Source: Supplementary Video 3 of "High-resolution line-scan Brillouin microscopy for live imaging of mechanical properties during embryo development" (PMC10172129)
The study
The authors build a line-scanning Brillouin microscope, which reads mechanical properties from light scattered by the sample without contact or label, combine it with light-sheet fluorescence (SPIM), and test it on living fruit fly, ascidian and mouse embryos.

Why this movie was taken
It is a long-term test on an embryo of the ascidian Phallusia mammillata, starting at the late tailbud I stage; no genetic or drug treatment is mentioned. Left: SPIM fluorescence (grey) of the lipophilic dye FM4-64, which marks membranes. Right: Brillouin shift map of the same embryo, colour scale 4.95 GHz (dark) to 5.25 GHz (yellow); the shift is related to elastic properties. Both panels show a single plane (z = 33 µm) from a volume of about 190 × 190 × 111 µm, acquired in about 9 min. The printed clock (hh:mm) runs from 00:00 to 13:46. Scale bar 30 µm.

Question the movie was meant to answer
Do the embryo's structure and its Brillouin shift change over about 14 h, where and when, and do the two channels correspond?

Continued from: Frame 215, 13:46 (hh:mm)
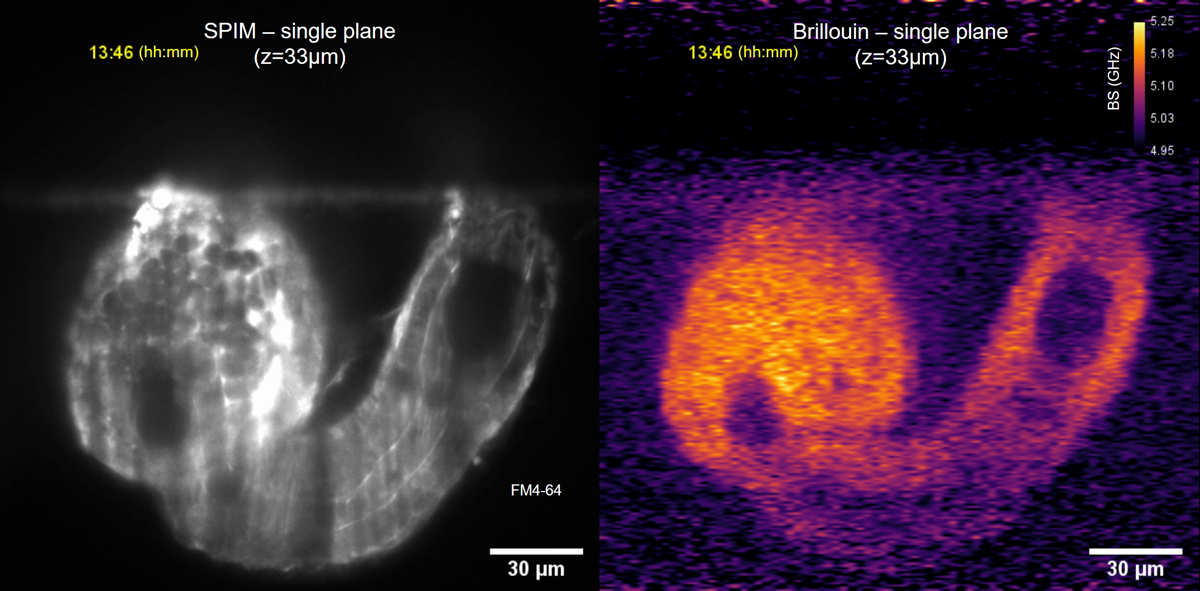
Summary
This ascidian embryo joins a compact trunk to a curved tail. In other ascidians the tail relaxes and straightens at late tailbud stages as it elongates (PMC8718802), and notochord cells secrete fluid into pockets that merge into a lumen (PMC10007804).

Here the tail uncurls from the trunk over the first 5 h, then pauses. The proximal tail fades from this plane in both channels from about 01:28 to 07:22, but not from the whole-volume projection, so it left the plane. At 06:23 to 07:22 a fluid-like pocket appears in the distal tail. More compartments open beside it, enlarge and merge; stained partitions between them persist until 12:47, and by 13:46 one cavity fills the tail core, probably notochord lumen. A narrow low-shift cleft comes and goes near the trunk's tail-facing rim around 04:25, and a basal trunk cavity opens from about 09:20 and enlarges. Between 07:52 and 08:21 the trunk jumps about 40 µm toward the tail as FM4-64 brightens and dye-rich material appears on it. The tail base then returns to the plane, and the tail uncurls again from about 10:19 to 13:46. The trunk core keeps the highest shift throughout.

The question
Partly answered. Structure and shift both change, most clearly where low-shift cavities open: in the distal tail (07:22, 10:19, 13:46) and trunk base (10:19, 13:46). There the channels correspond, since low shift coincides with missing FM4-64, although FM4-64 resolves thin partitions that the shift map misses. Elsewhere they diverge: the trunk core has the highest shift while weakly stained at 00:00, and the later rise in dye brightness and the rounded cells have no clear shift counterpart. Uncurling is a real change of posture, seen in the projection too, but the jump interrupts it. The shift also depends on refractive index and density, so tissue stiffening or softening is not demonstrated. The offset seams at 07:52 and 09:20 carry the medium's edge with them, so they are acquisition faults and not muscle twitches.

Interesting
First, the tail cavity inflates while its wall's shift falls by only about 0.02 GHz, which blurring of a thinner wall with fluid could explain. Pressure may stiffen the tail as a whole without raising the wall's Brillouin signal. I am fairly confident of the cavity, less of its identity or pressure. A notochord membrane reporter, puncture, and blocking fluid secretion would test this.

Second, the trunk core's persistently high shift may reflect dense, yolk-rich endoderm rather than stiffness. In adipocytes, lipid droplets have a higher shift but a lower longitudinal modulus than cytoplasm once density is counted (PMC8816383). This is plausible here but unproven. Refractive-index maps, an endoderm marker and Brillouin linewidth could separate density from mechanics.

Third, rounded compartments and angular dye-rich patches accumulate in the upper trunk after the jump, while dye keeps building up in the embryo. They could be mesenchyme dispersing, or cells stressed by dye, light or handling. Continued lumen growth and uncurling show that development went on. Unimaged and undyed siblings, a mesenchyme reporter, a cell-death marker and later hatching or swimming would distinguish these.

